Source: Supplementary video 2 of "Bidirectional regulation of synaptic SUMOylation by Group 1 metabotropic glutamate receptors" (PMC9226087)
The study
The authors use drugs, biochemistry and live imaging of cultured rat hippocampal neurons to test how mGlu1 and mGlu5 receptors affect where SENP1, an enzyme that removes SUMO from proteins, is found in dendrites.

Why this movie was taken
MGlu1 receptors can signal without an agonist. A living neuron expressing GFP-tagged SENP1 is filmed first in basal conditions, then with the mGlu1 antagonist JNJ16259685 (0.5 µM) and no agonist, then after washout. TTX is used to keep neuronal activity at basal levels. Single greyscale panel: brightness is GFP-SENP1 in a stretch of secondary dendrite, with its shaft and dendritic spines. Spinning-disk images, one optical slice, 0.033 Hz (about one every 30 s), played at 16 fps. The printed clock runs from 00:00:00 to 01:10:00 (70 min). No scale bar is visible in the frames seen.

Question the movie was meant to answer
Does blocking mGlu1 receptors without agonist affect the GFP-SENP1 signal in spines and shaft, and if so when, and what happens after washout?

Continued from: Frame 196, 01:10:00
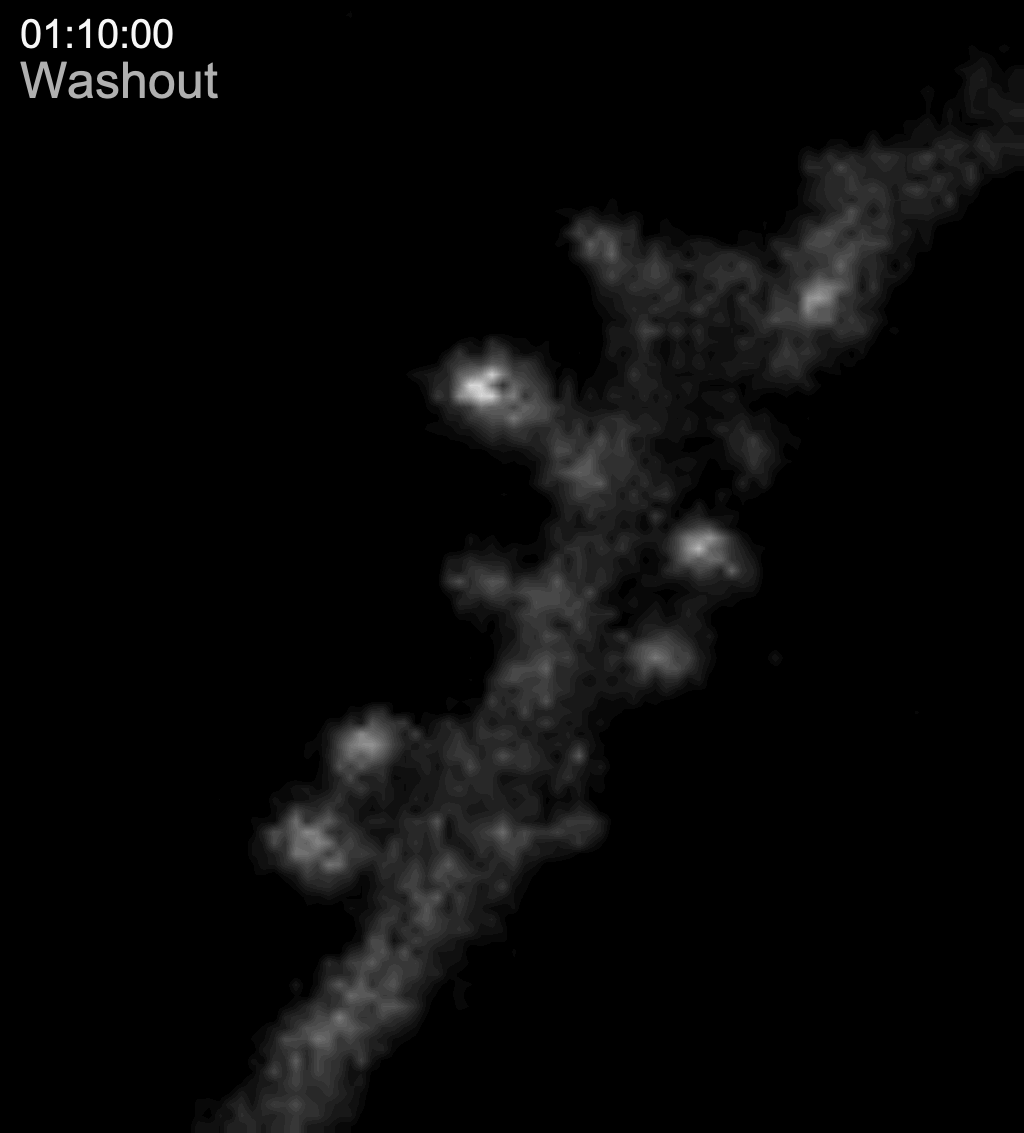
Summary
SENP1, which removes SUMO from proteins, moves between dendritic shaft and spines; entry, exit and retention set its level in each spine. At 00:00:00 it filled the shaft and most heads, often at similar brightness. TTX silenced action potentials, so tonic mGlu1 signalling was the target of JNJ, marked from 00:10:00. From minute to minute spines repeatedly reshaped, probably through actin. Beneath that, several heads on both flanks slowly gained SENP1 signal.

Averaged over seven heads, the spine signal was 0.95 times the shaft signal in basal conditions, about 1.1 by 00:26:00, 1.3 by 00:38:00 to 00:42:00, and 1.4 by 00:54:20. By 00:42:00 the upper mid-right head had reached about three times its basal signal, the large left-flank head 1.8 times and the lower head of the lower-left pair 1.5 times. The mid-left head and the spine at the bend ended near basal. The average shaft held steady to about 00:49:00; from about 00:43:00 it weakened in places but not lower down. Washout, marked from 00:55:20, reversed nothing: the ratio ended near 1.6.

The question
The movie answers partly. With antagonist alone, spine SENP1 signal rises relative to shaft, clearly by 00:26:00 and strongly by 00:38:00, without an equal early shaft loss. Washout brings no return within 14 min 40 s. JNJ16259685 is potent at nanomolar doses (PMC2656819) and was used at 0.5 µM, so some may remain bound. The cause is not established. The large left-flank head already gained about a fifth before the drug. In two sibling recordings from the study, several spines rose by about 40 to 60% during the basal ten minutes. There is no vehicle recording or volume marker, and fold changes of dim heads are probably overstated because faint signal is cut to black. Tonic mGlu1 signalling could limit SENP1 in some spines, but slow filling of spines or growth of heads during imaging could look the same. Bleaching could dim the shaft, but would not brighten heads.

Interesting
First, neighbouring spines differ: the upper mid-right head triples under blockade while its lower neighbour stays near or below basal, then gains only from about 00:50:00, mostly during washout. Local retention, perhaps reflecting mGlu1 content, or head volume might differ. Confidence in the divergence is high, in this cause low. Imaging GFP-SENP1 with a red volume marker, then staining mGlu1, would test it.

Second, the spine gain begins while the shaft is steady, and parts of the shaft fade only later. SENP1 in spines could be held by binding, as mGlu5 activation slows its exit in other work (PMC7693135), or the heads could be enlarging; late focus change could add to it. Confidence is high for the pattern, low for binding. Photobleaching recovery in spine and shaft, z-stacks and vehicle recordings would separate these.

Third, the small spine low on the right flank is bright at 00:00:00, loses over half its signal before the drug, is faint at 00:26:00 and undetectable by washout. The stalked spine at 01:10:00 lies farther up the shaft, so the two are different structures and the first may have retracted. Confidence is high that they differ, low for retraction. A membrane marker with z-stacks would test it.

